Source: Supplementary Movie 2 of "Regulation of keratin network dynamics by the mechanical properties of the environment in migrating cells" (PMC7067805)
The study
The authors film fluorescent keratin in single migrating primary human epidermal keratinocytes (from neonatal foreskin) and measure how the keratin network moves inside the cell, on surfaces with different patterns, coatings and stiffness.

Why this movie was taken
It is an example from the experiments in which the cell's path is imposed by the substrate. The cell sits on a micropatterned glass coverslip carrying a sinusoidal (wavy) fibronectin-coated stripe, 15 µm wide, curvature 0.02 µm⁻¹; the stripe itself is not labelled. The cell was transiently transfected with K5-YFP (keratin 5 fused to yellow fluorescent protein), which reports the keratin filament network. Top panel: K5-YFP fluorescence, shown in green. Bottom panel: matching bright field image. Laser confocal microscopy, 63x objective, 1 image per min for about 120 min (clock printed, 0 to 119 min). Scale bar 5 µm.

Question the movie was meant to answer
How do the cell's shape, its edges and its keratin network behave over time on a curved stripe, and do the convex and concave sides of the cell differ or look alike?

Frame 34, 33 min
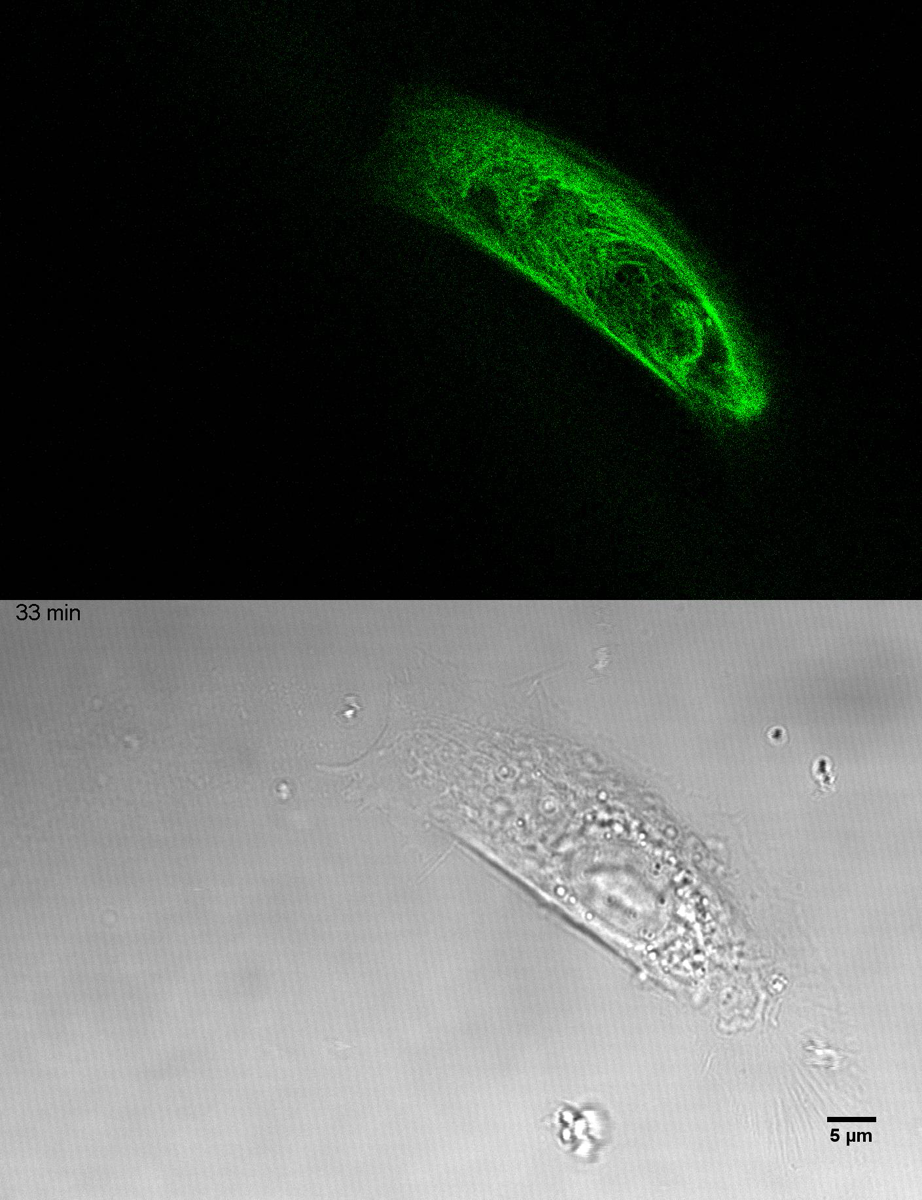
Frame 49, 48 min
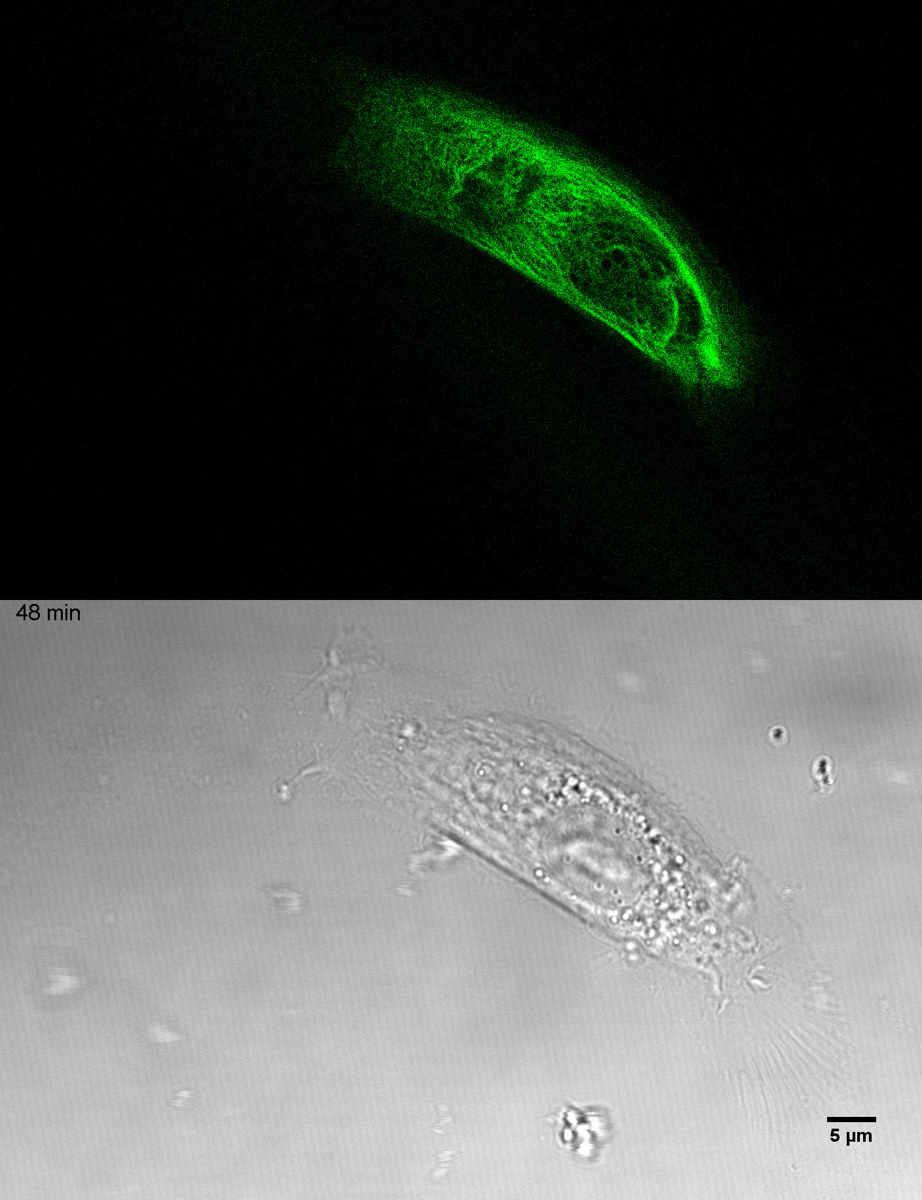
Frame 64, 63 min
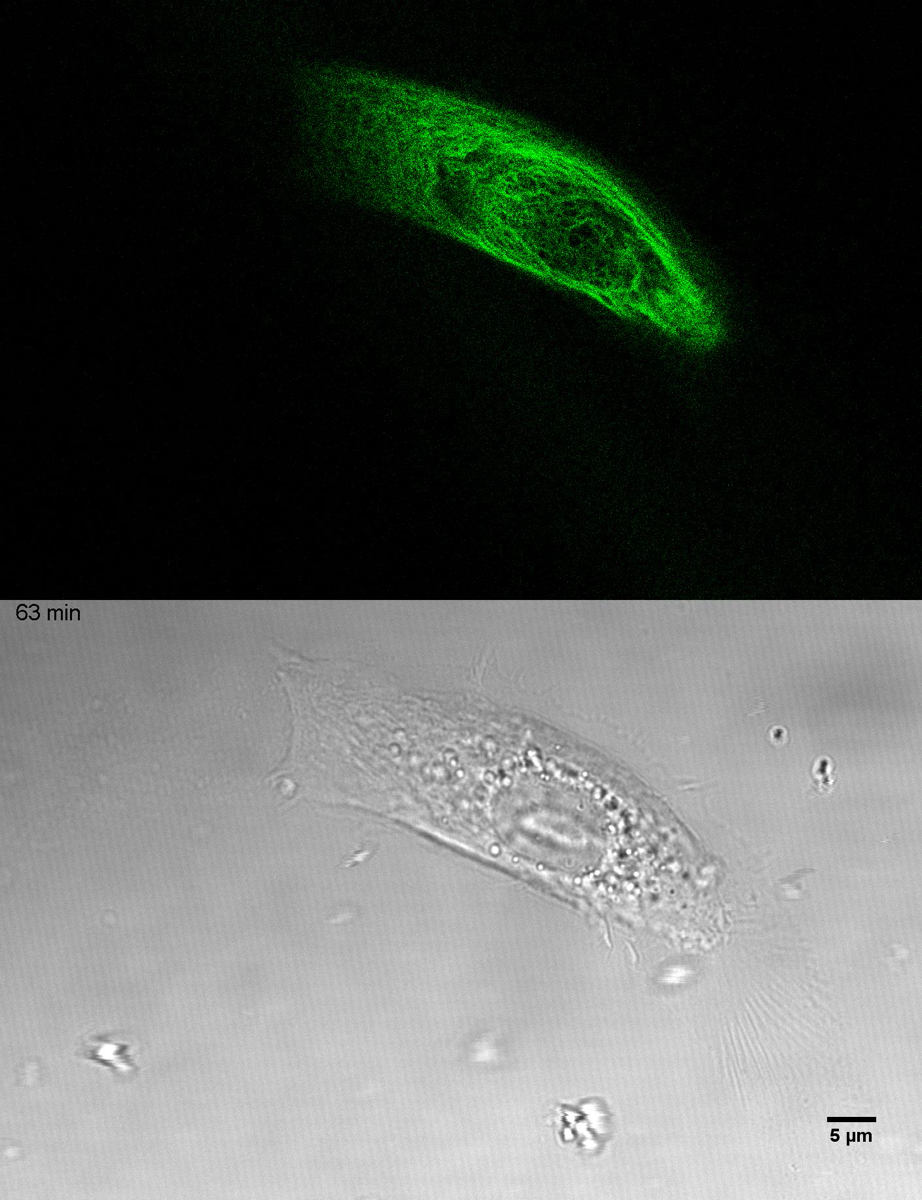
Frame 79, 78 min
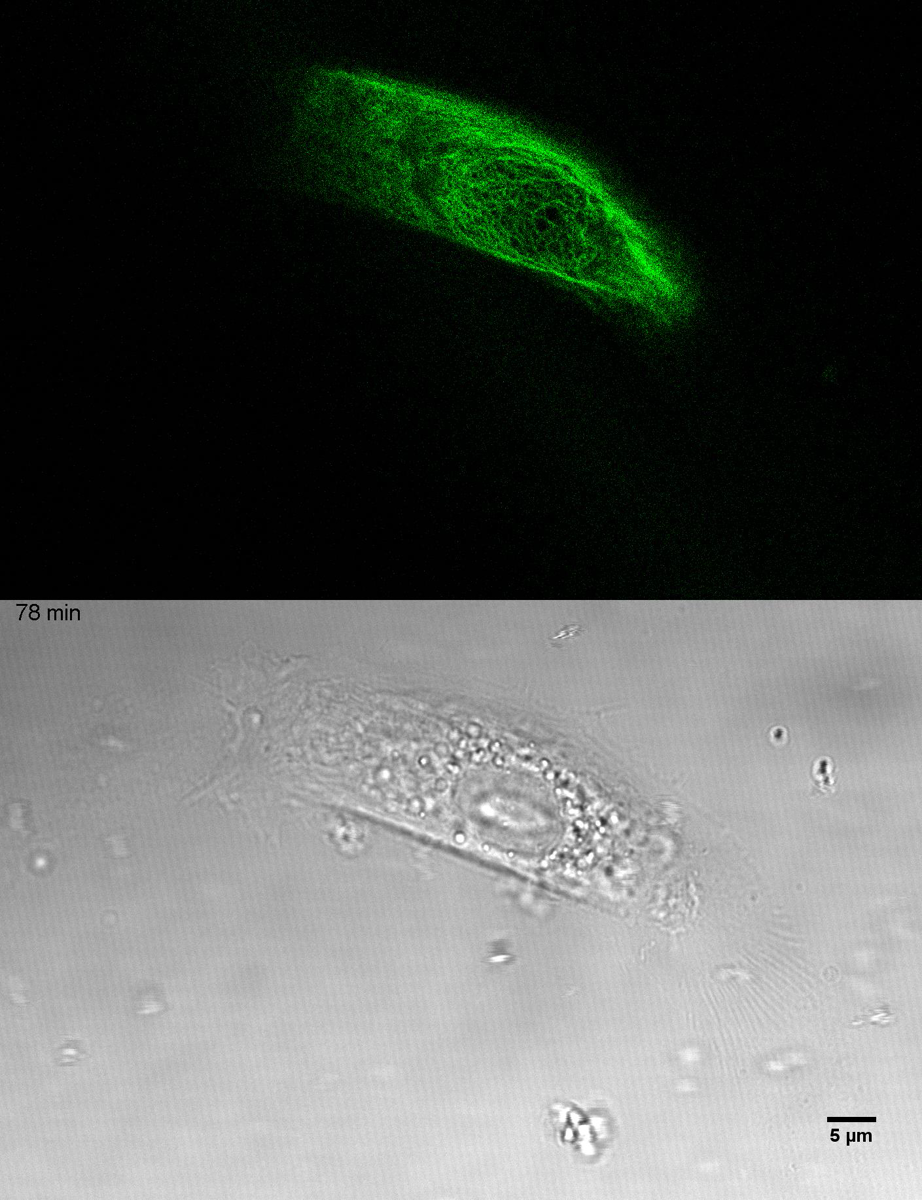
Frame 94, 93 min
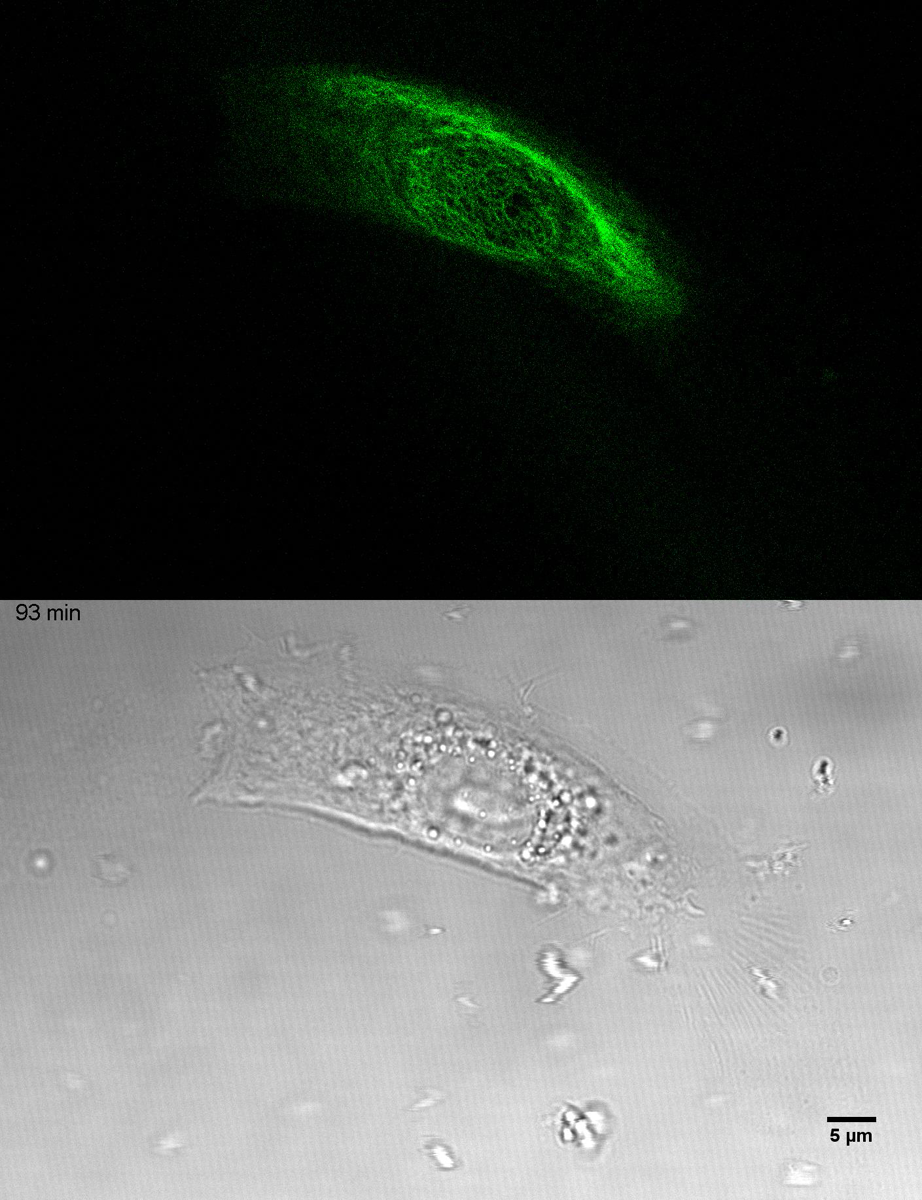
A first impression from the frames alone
A pair of holes in the keratin cage survives for over 90 min and drifts from near mid-nucleus to its rear half. Seen: from about frame 24–28 two adjacent dark holes sit in the front to middle part of the cage. By about frame 64 they lie roughly 3 µm behind the nuclear centre, and they stay near there to frame 120 while the nucleus travels far. Inference: the cage keeps its architecture long enough to carry a landmark, but at first it slips rearward over the nucleus or the nucleus moves forward inside it. Later the two become coupled. Weak then firm coupling between cage and nucleus would be an unusual readout. Distances are rough, and a nuclear bump or organelle could make the holes.

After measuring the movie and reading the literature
Keratin mesh slips backwards relative to a moving nucleus
In one crawling skin cell, two holes in the keratin mesh stayed trackable for about 95 minutes and moved about 6 µm backwards relative to the nucleus, fast at first and slower and unevenly later.

Untested first: no z-stack, nuclear-envelope marker or photoconversion is available, so contact between keratin and nucleus, and any change in their coupling, cannot be shown here.

What is seen, in one cell, is a pair of dark holes in the keratin mesh at the nucleus that can be followed from about frame 24 to 120. All 8 independent tracks agree within 0.4 µm. The pair keeps its appearance longer than a typical mesh patch at 30-40 min, but by 60 min its shape has changed and the best other patches do better. So the holes are a good landmark, not proof of a uniquely stable mesh.

Against the nucleolus, they move from 2.6 µm ahead of its centre to 3.7 µm behind it. Hole slip averages 0.16 µm/min to frame 48, 0.07 to frame 76 and about zero after that. The surrounding mesh slips too, but in finer windows its slip does not stay at zero: it rebounds to about 0.1 when the nucleus speeds up again. Drift, panel alignment and a wandering nucleolus do not account for the movement.

Rearward slip of keratin relative to the nucleus appears in 3 of 3 cells with a visible nucleus: this one, a free cell and one on a straight stripe. In all three it weakens as the nucleus slows. Whether only keratin lags is unsettled. Granules ride with the nucleus in the free cell; here they do so beside and behind it but not in front; on the straight stripe the bright-field texture lags more than keratin.

The source paper explains most of this. It reports retrograde flow in the front and centre, a minimum near the nucleus, a central speed on stripes close to our early value, and central flow that depends strongly on migration speed. It images the ventral plane, so the mesh probably lies under the nucleus and "cage" is doubtful. The simplest account is known inward keratin flow beneath an advancing nucleus.

What remains new is modest: a landmark followed for about 95 min, the slip stated in the nuclear frame, and its decline within a cell. Slip also falls as a fraction of nuclear speed, from 0.55 to about 0.2 here, 0.59 to 0.34 in the free cell and barely on the straight stripe. Speed alone may therefore not suffice, but firm coupling is inference, with fading flow or keratin crowding as alternatives. Next: z-stacks with an envelope marker, photoconverted patches above and below the nucleus, and two-hour movies of many cells.

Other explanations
(1) Stage drift or misregistration: about 3%; debris and panel alignment steady after f21.
(2) Different holes in successive focal planes: about 7%; 8 of 8 tracks agree, but there is no z-stack and the mesh fills in between f24 and f70.
(3) Nuclear rolling with attached mesh: about 5%; outline and nucleolus shape are stable after about f28.
(4) Organelle or nuclear bump at the holes: about 4%; none in bright field and neighbouring mesh moves along; a transparent body is not excluded.
(5) The cytoplasm lagging, not keratin alone: open. In Movie 1 granules ride with the nucleus (-0.03 to 0.07). In Movie 2 they do so beside and behind it, but not in front. In Movie 3 bright-field texture outside the nucleus slips early MORE than central keratin (front 0.623, rear 0.321 against 0.142), though matching there is sparse. Keratin-specific slip holds clearly in 1 of 3 cells, partly in 1, and not in 1.
(6) Slow-down due to position on the rearward slip gradient: contributes, but slip also falls at fixed positions.
(7) Slow-down due to falling speed: see best explanation; probably contributes.

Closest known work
Nearest: PMC7067805 (source; opened): the same slow rearward central flow and its dependence on speed, as time averages in the cell frame. Left as new: one landmark followed for about 95 min, slip expressed against the nucleus, and its decline within a cell.
PMC13558057 (opened): nucleus escapes its keratin cage and the perinuclear network slides basally in stretched epithelia; vertical and strain-driven, not crawling cells.
PMC4379186 (opened): model with inward keratin speed decaying near the nucleus; nuclear-cage stabilisation mentioned, not modelled.
PMC8979588 (opened): separates keratin above and below the nucleus in 3D; no dynamics in passages read.
PMC9131083 (opened): CMove flow on D-shaped patterns; no nuclear-frame slip in passages read.
Eight searches found no nuclear-frame landmark study; non-open papers were not reachable.

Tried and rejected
Rejected: stage drift, panel misregistration, tracker drift, visible organelle at the holes. Withdrawn after a check: slip "falling to zero", a lasting plateau, and keratin-specific slip as a general statement. The reader's f64 arrival was corrected (offset rises to about f80) and so was the mid-nucleus start. The single-frame granule estimate was replaced by a 3-frame one. Late outline distances set aside because fluorescence fades (mask mean 83 to 55).

